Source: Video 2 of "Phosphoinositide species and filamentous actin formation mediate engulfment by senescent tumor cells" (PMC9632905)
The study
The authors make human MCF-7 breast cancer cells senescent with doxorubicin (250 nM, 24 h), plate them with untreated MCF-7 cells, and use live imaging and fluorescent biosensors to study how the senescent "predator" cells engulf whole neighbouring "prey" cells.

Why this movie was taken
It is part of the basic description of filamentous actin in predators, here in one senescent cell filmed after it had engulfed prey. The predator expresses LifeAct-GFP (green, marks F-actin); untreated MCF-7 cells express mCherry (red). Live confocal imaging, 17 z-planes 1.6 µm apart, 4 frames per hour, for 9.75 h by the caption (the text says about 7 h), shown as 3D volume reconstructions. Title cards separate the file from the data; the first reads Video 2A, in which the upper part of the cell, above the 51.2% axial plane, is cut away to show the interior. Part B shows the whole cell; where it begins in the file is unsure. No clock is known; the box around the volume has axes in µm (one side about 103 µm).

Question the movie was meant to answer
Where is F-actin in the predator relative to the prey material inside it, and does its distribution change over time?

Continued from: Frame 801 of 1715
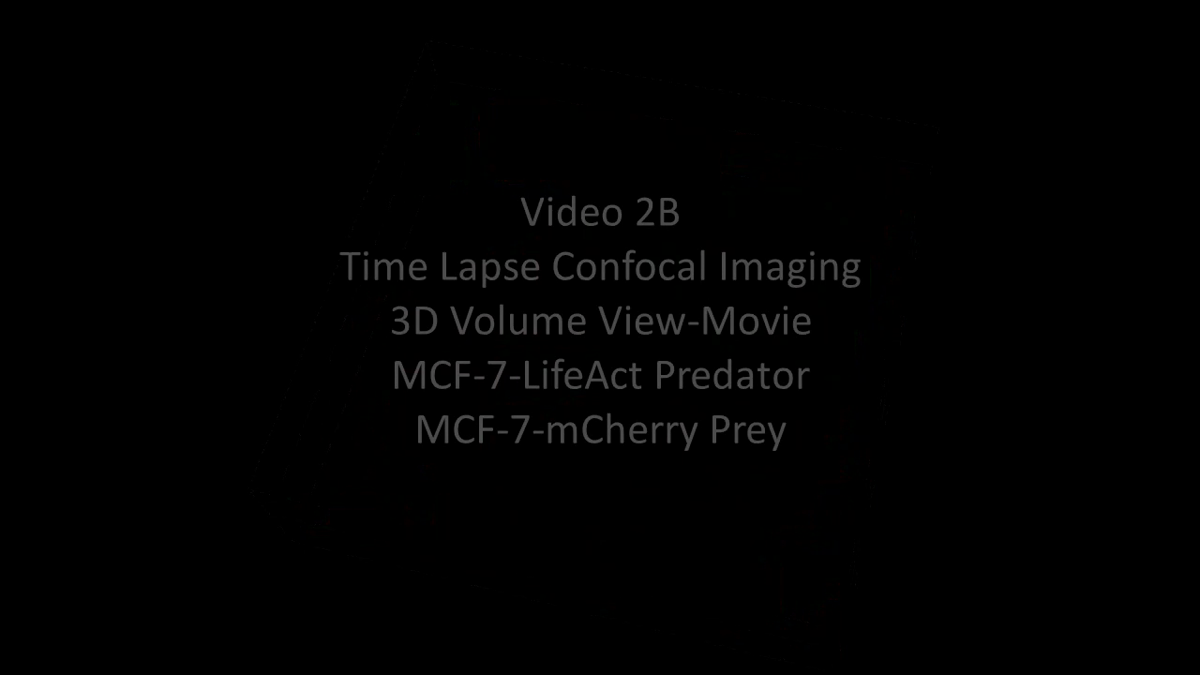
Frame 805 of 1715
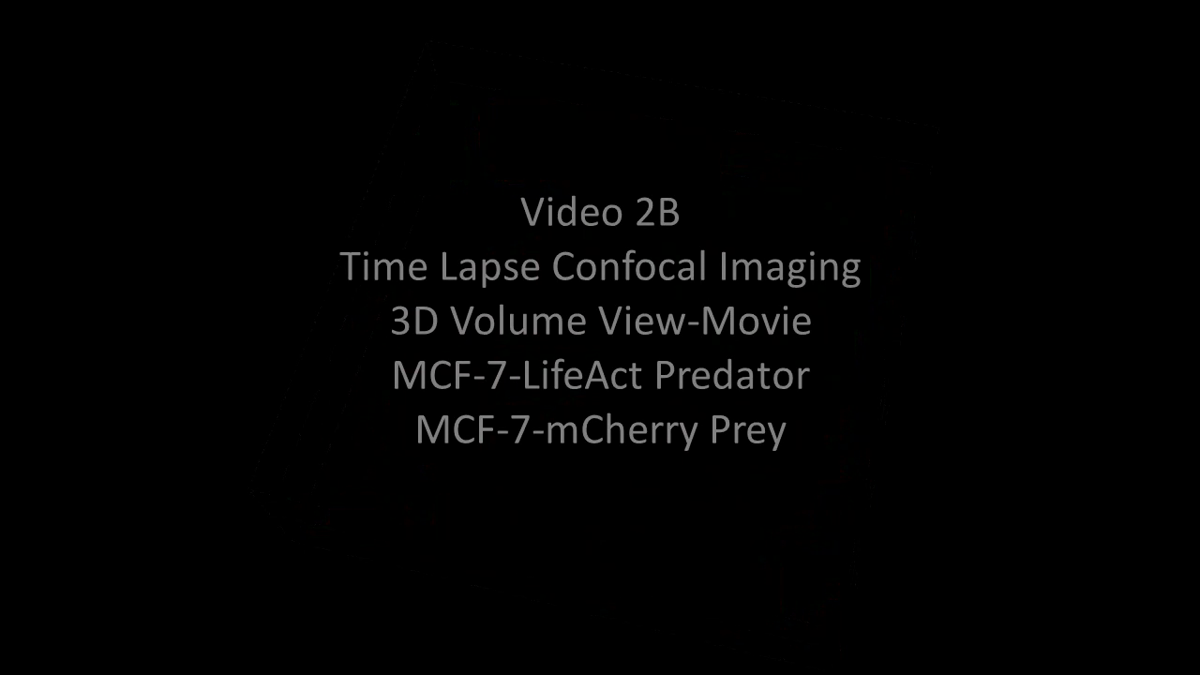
The predator and its prey are out of view: only the part B title card brightens over the last trace of the cutaway series, so no biological time passes and the readings of F-actin and prey breakdown from part A stand unchanged, neither supported nor weakened.

The card again names the predator as the LifeAct cell and the prey as the mCherry cells, which fits treating LifeAct-GFP as the predator's own actin. It does not settle whether the smaller LifeAct-positive bodies beside the predator were separate cells or shed pieces, since any other senescent cell in the culture would probably carry the same label. The whole-cell view should help there, by showing whether a bridge of LifeAct-GFP above the cut plane joined them to the predator.

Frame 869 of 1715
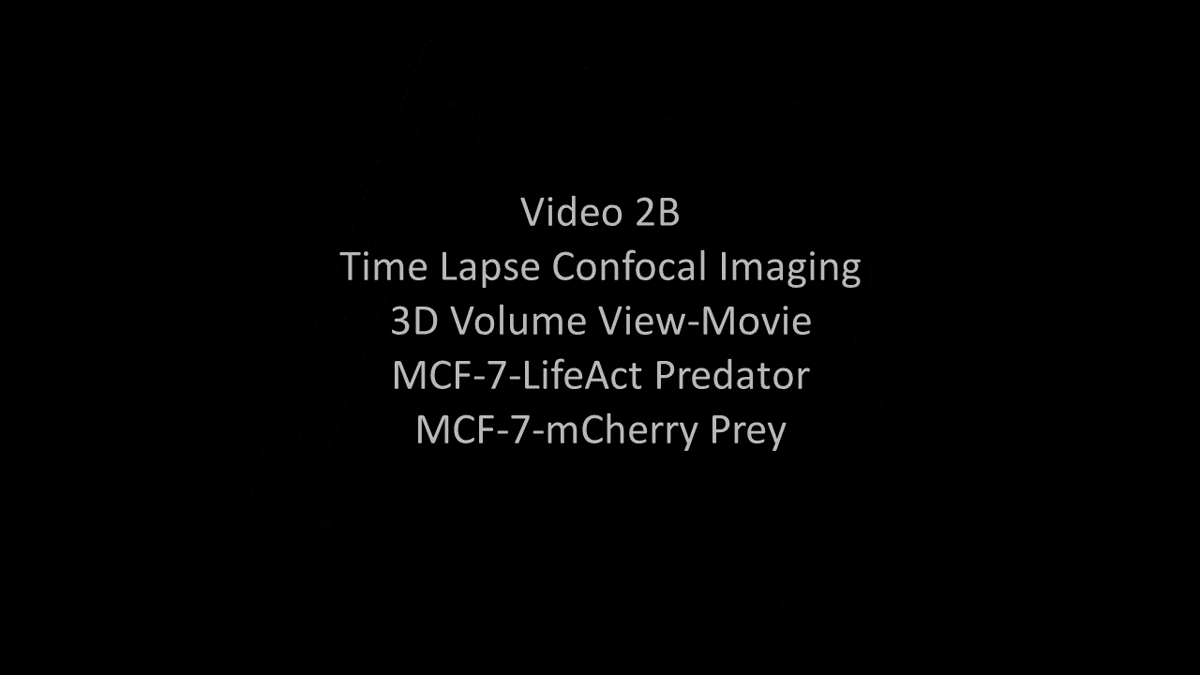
The predator and its prey stay out of view: the part B title card brightens fully and begins to fade, so no biological time passes and the part A readings of F-actin and prey breakdown stand as they were.

One of those readings can be put to a sharper test once the whole cell appears. If the predator truly breaks its prey down, total mCherry inside it should fall or scatter into small pieces through the full depth of the cell; if the rounding cell merely lifted the prey above the cut plane, compact mCherry masses should still be there after they vanished from the cutaway. LifeAct-GFP over the top of the cell could partly veil them, so persisting masses would be stronger evidence than apparent loss.

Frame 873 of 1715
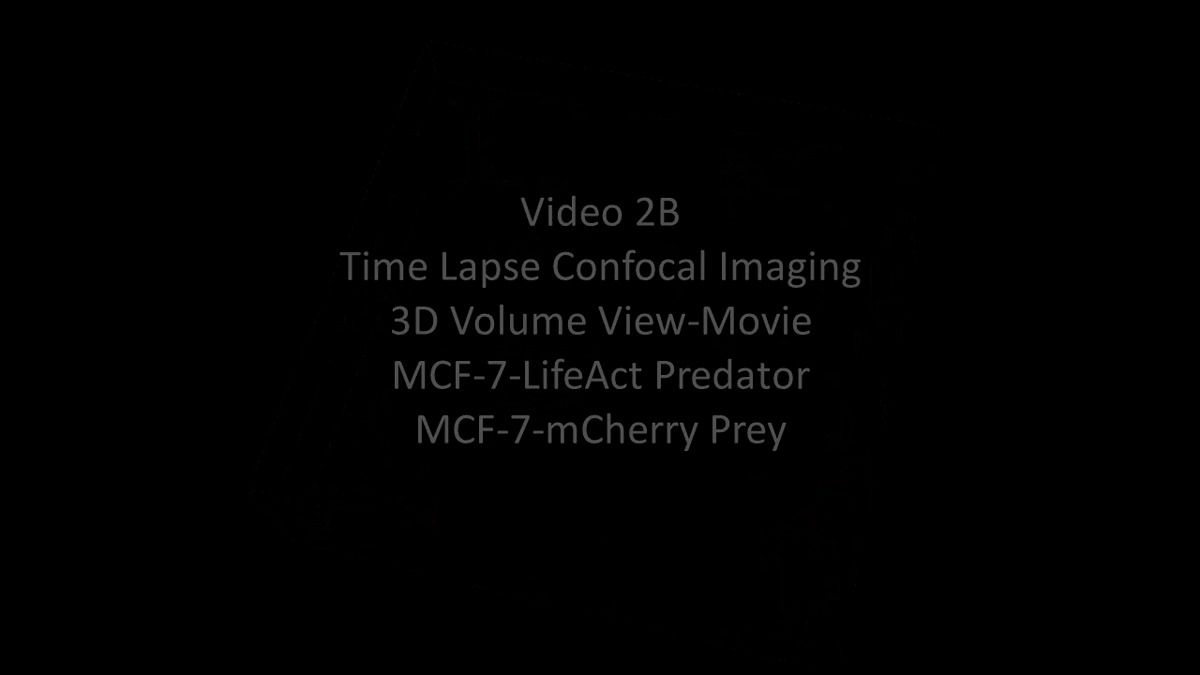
The predator and its prey are still not readable: the part B title card fades further and only the faintest outline of the volume box and scattered traces of signal lie behind it, so no biological time passes. The dimming text says nothing about LifeAct-GFP or mCherry, and the part A readings, with actin kept around a shrinking prey vacuole as the prey broke up, are neither supported nor weakened.

When the whole cell emerges, its first views will be partly faded in, so weak F-actin or faint prey there should not be taken as a real low level. The prey masses can be fairly compared with part A only at full brightness and from a similar viewing side, since the earlier switch of face was enough to hide the internal actin band.

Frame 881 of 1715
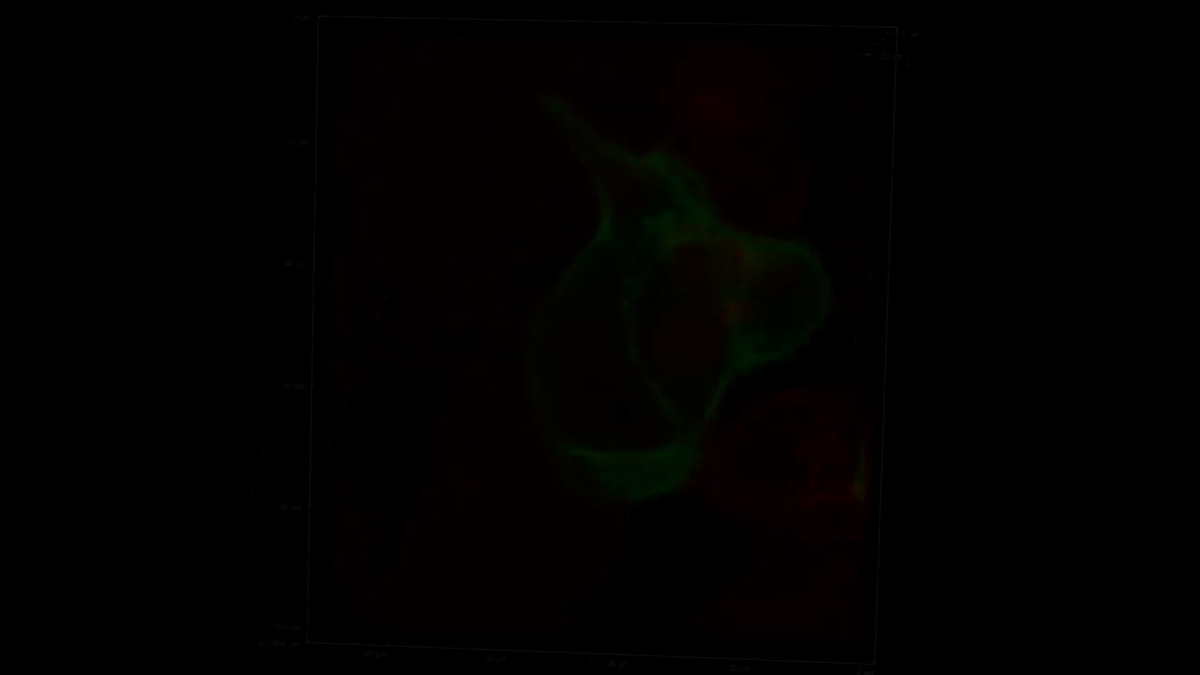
The predator is back at the state it had in the first hour of part A, with two mCherry prey masses inside, so this is almost certainly the same recording restarted, roughly 45 minutes in, rather than new engulfment. The larger lobe is already rounded rather than square-cornered. LifeAct-GFP forms a thin, nearly continuous rim around a spindle-shaped compartment, about 17 by 35 µm, which holds both masses with space around them. This supports one large vacuole bordered by F-actin. The rim joins the outer cortex on one side, where vacuole and cell edge cannot be told apart.

The rim stays visible even with the whole cell in view, so the cortex over the vacuole is probably thin. Actin is densest at the base of the tapering arm and in a cap at the opposite pole, perhaps adhesion or contractile sites. The LifeAct-poor lobe beside the vacuole fits a displaced nucleus, though a second, tightly apposed cell remains possible. The view is only fading in, so prey texture and brightness cannot yet be judged.

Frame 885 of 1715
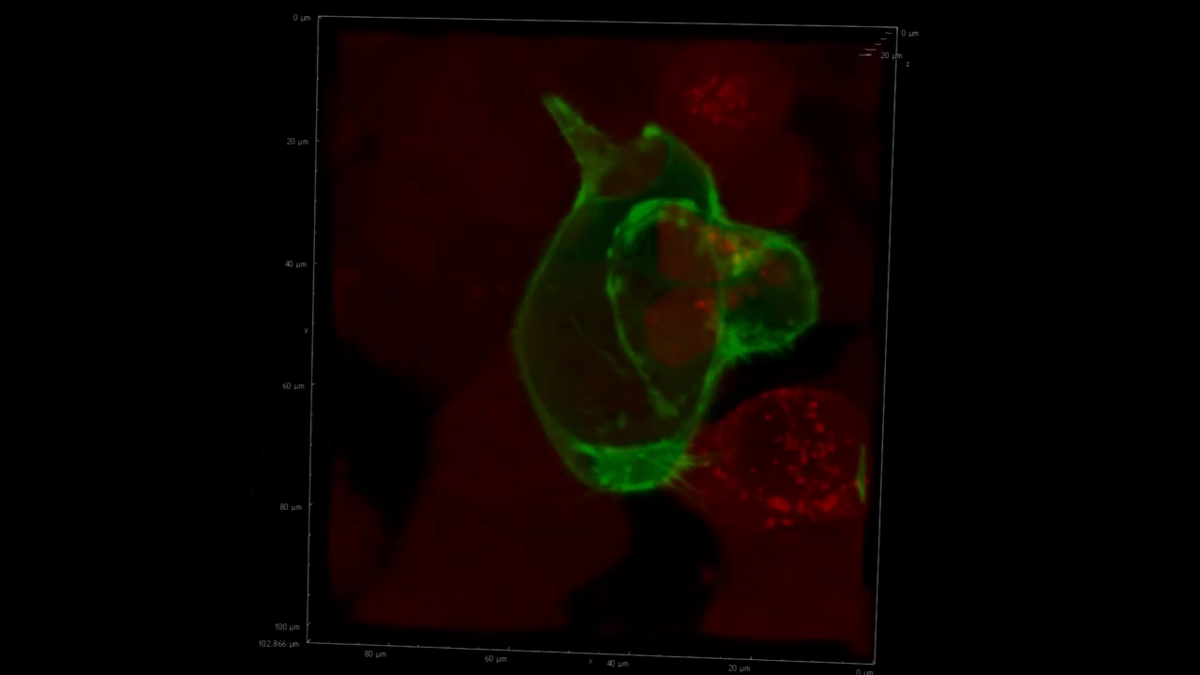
The predator reshapes the F-actin around its prey vacuole while both mCherry masses stay inside. At the vacuole's upper end, ruffled LifeAct-GFP at the base of the arm gives way to a thick arc over the upper mass. The rim's lower end no longer reaches the opposite pole, stopping short in a small actin-rich knob. The vacuole is probably being pulled or contracted away from that pole by actomyosin, though a shift in depth could contribute. The framing is steady and the pattern itself changes, so this is more than fade-in, probably one 15-minute step.

Fine spikes, perhaps retraction fibres or filopodia, extend from the actin-dense pole toward a neighbour, without engulfing it. mCherry specks beside the masses and in the side lobe probably mark fragments, but brightening may simply reveal them. Faint strands crossing the large LifeAct-poor region are probably cortical fibres over it; that region is large for a nucleus, so a second vacuole remains possible.

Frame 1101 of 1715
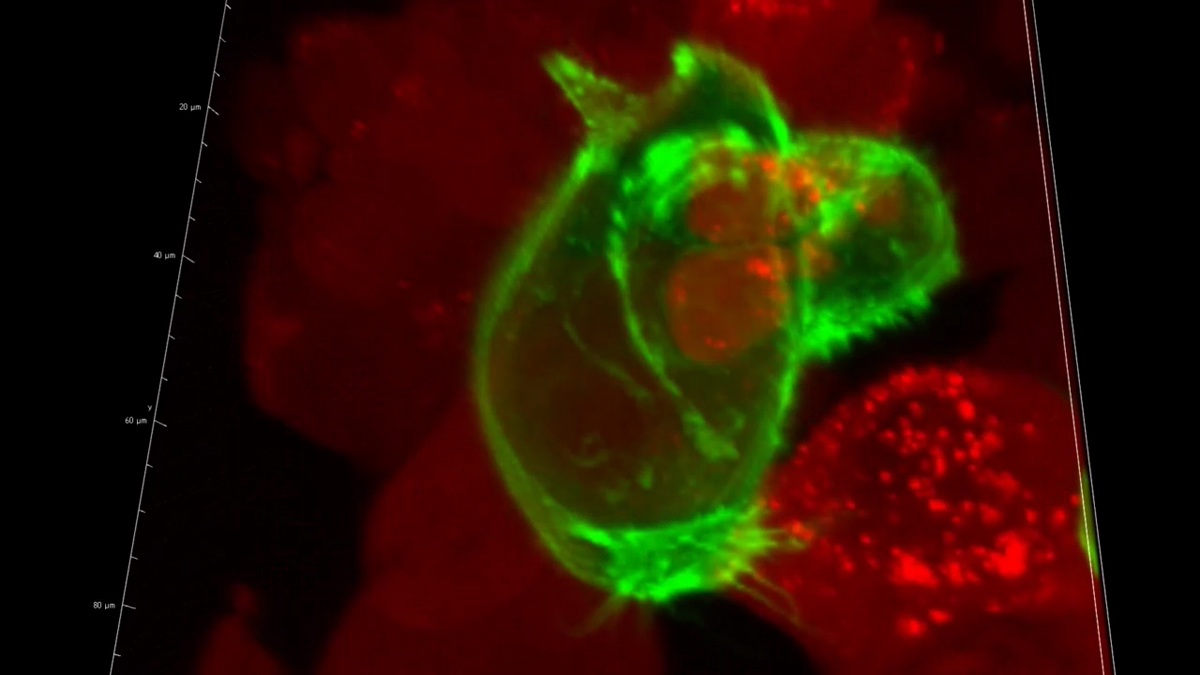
The predator has not returned to an earlier state biologically. The recording runs forward and then back to its opening time points, where arm, vacuole and even the neighbour's mCherry specks recur, so the net lack of change means nothing.

Read in time order, the predator withdraws its tapering arm, briefly leaving one thin LifeAct-GFP-positive filament, probably a retraction fibre. At the opposite pole the spiky cap gives way to parallel actin bundles and a taut edge, suggesting rising actomyosin tension. The side lobe's ruffled margin smooths. F-actin stays around the vacuole as its rim folds into several arcs, and the two prey masses turn granular but remain inside, as in the cutaway.

A smaller LifeAct-positive body enters from the field's edge and reaches the predator without being enclosed. It is therefore a separate cell rather than a shed fragment, at least at this stage. Its rounded ends and actin-dense waist suggest blebbing, contractile movement; mCherry specks in or over it could be earlier prey or the speckled neighbour beneath.

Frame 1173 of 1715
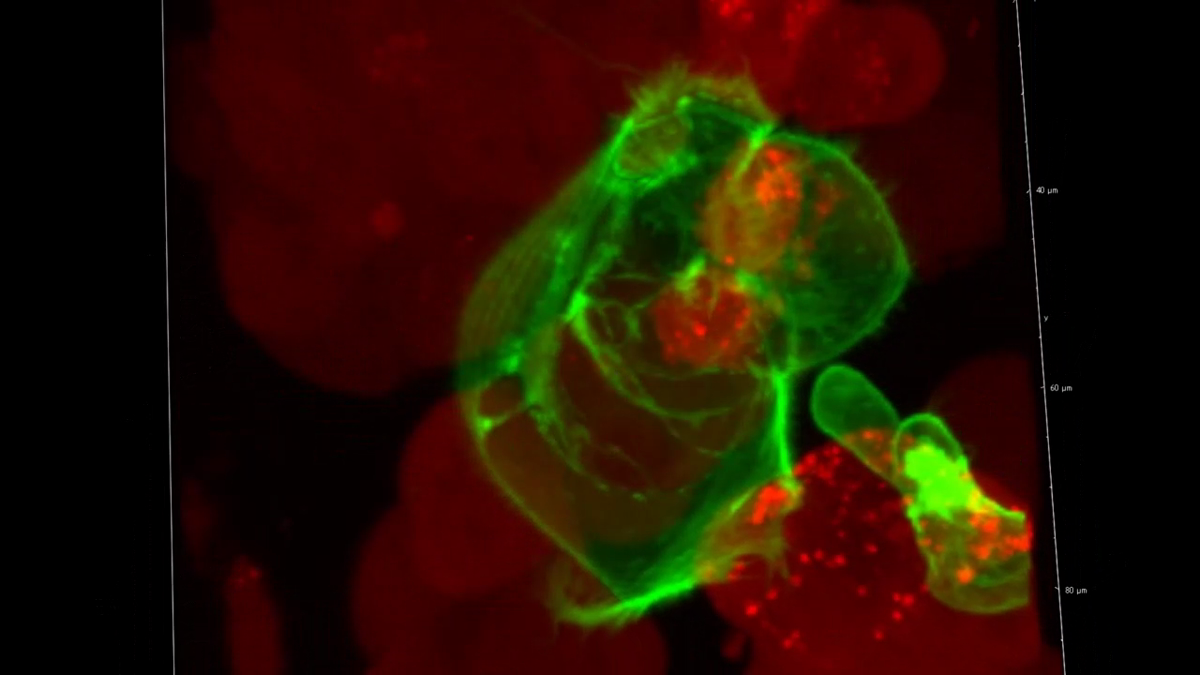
The predator repeats its opening rearrangement, because this is the same recording replayed forward from a slowly tilting viewpoint, not a second round of behaviour. The arm again thins to one filament and is lost, the prey turn granular, and F-actin around their vacuole folds into several arcs.

What this pass shows better is the contact with the speckled neighbour. Spikes at the predator's actin-dense pole spread into a thin, faint LifeAct-GFP sheet over that cell, and the sheet then narrows as parallel bundles and a taut edge strengthen behind it. A cluster of mCherry specks ends up in or under this edge while the neighbour shows fewer elsewhere. Nibbling of the neighbour is possible, but overlap in depth explains it equally well, and no cup closes.

The small LifeAct-positive cell pushes out a smooth, thin-walled lobe from its actin-dense waist, which fits pressure-driven blebbing. A gap still separates it from the predator here.

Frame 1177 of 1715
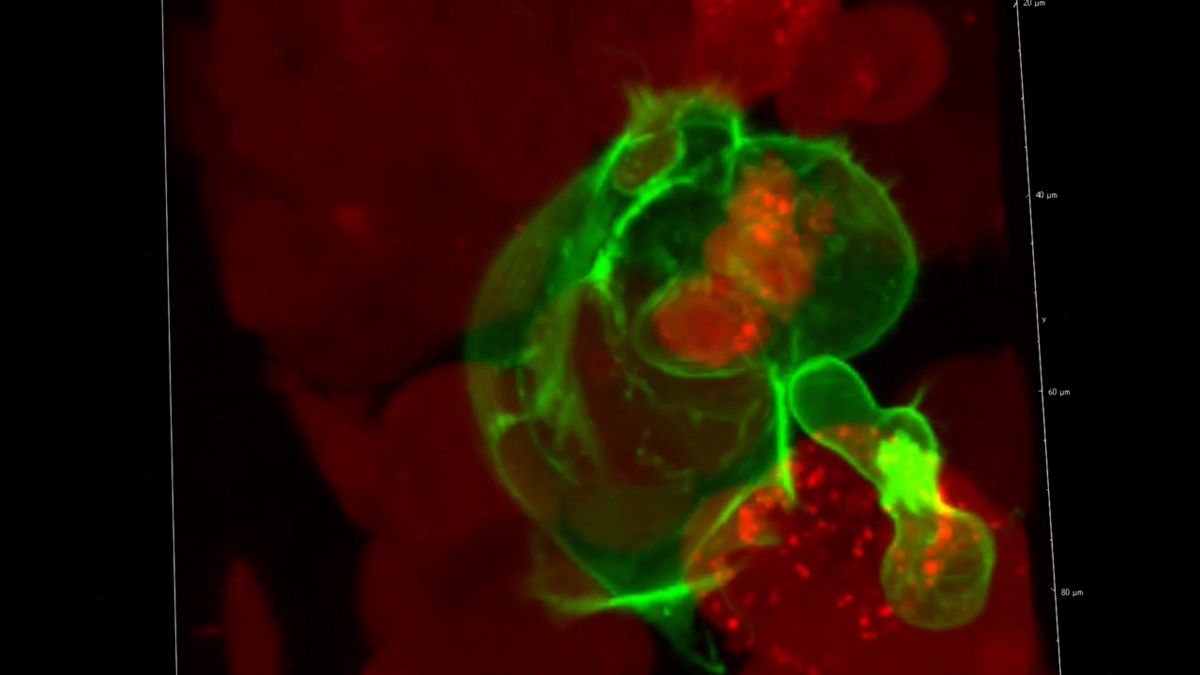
The small LifeAct-positive cell crawls on into the notch beside the predator, and the gap between them closes to apparent contact without either enclosing the other. Its actin-dense waist advances about 3 µm in one 15-minute step, while the rear draws into a rounded lobe. A contractile ring pushing cytoplasm between lobes would explain this. The mCherry specks seen over the rear and at the base of its front lobe lie where it overlaps the speckled neighbour, so they cannot be assigned to it.

In the predator, F-actin changes quickly around the prey: a smooth rim now curves around most of the lower mass, which looks more compact than a moment ago, and the two masses come together. The vacuole probably tightens locally, or a different depth dominates. Apparent granularity is therefore not a simple one-way measure of digestion. At the lower pole a small pointed protrusion extends between neighbours, while the speck cluster under the taut edge loosens, which weakens the nibbling reading.

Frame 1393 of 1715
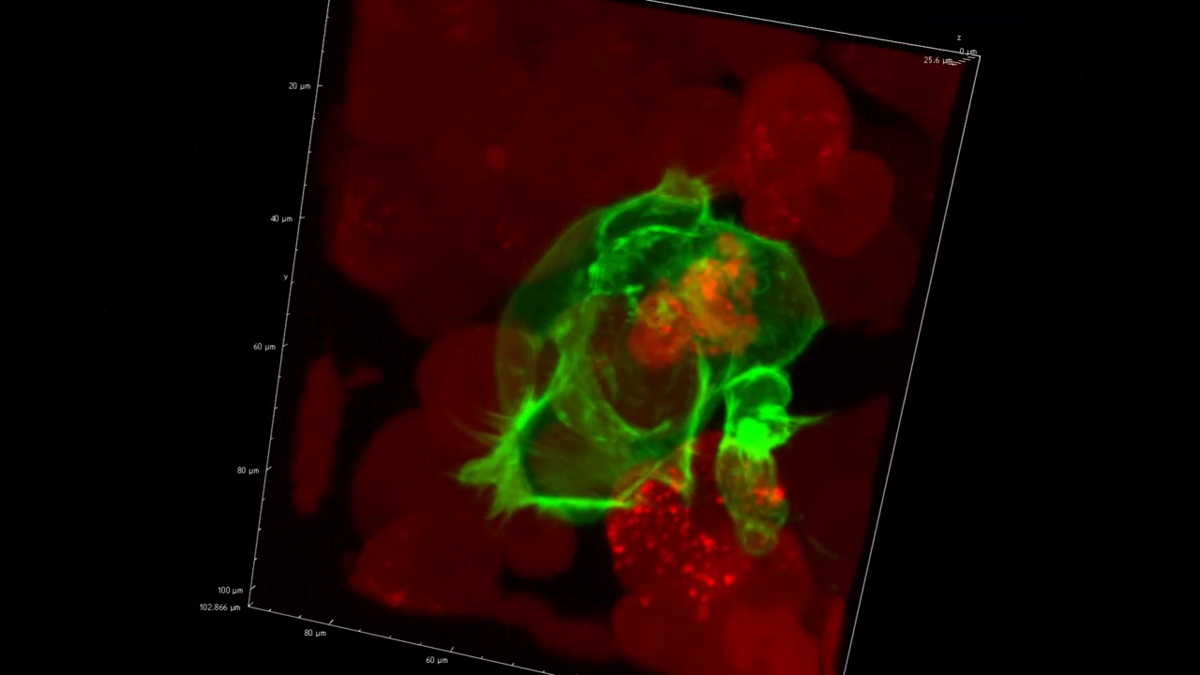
The predator anchors and tenses its lower pole while its prey begin to fragment at the margin, over about 45 minutes. The small protrusion at the pole withdraws, and parallel actin gathers into a thick, straight LifeAct-GFP bundle ending in a spiky corner, which later fans into a larger ruffled, spiked protrusion. The side lobe's edge turns from round to angular, as a cortex pulled between a few attachment sites would. Most of the middle of this interval only turns the volume, so the cellular changes fall near its start and end.

The smooth F-actin rim around the lower prey mass is lost in one step, so it was a transient coat or local tightening. The two masses press together and their combined area barely changes, about 190 to 180 µm², so little prey is lost here. The upper mass breaks into rounded clumps along its outer edge while the lower stays mostly smooth, about 9 by 12 µm. LifeAct-positive rings and strands lie in or over both, so actin probably re-forms on smaller compartments.

The LifeAct-positive small cell keeps contact with the predator but is not enclosed. Its front lobe shortens and ruffles and its rear narrows, suggesting a stalled, contracting cell.

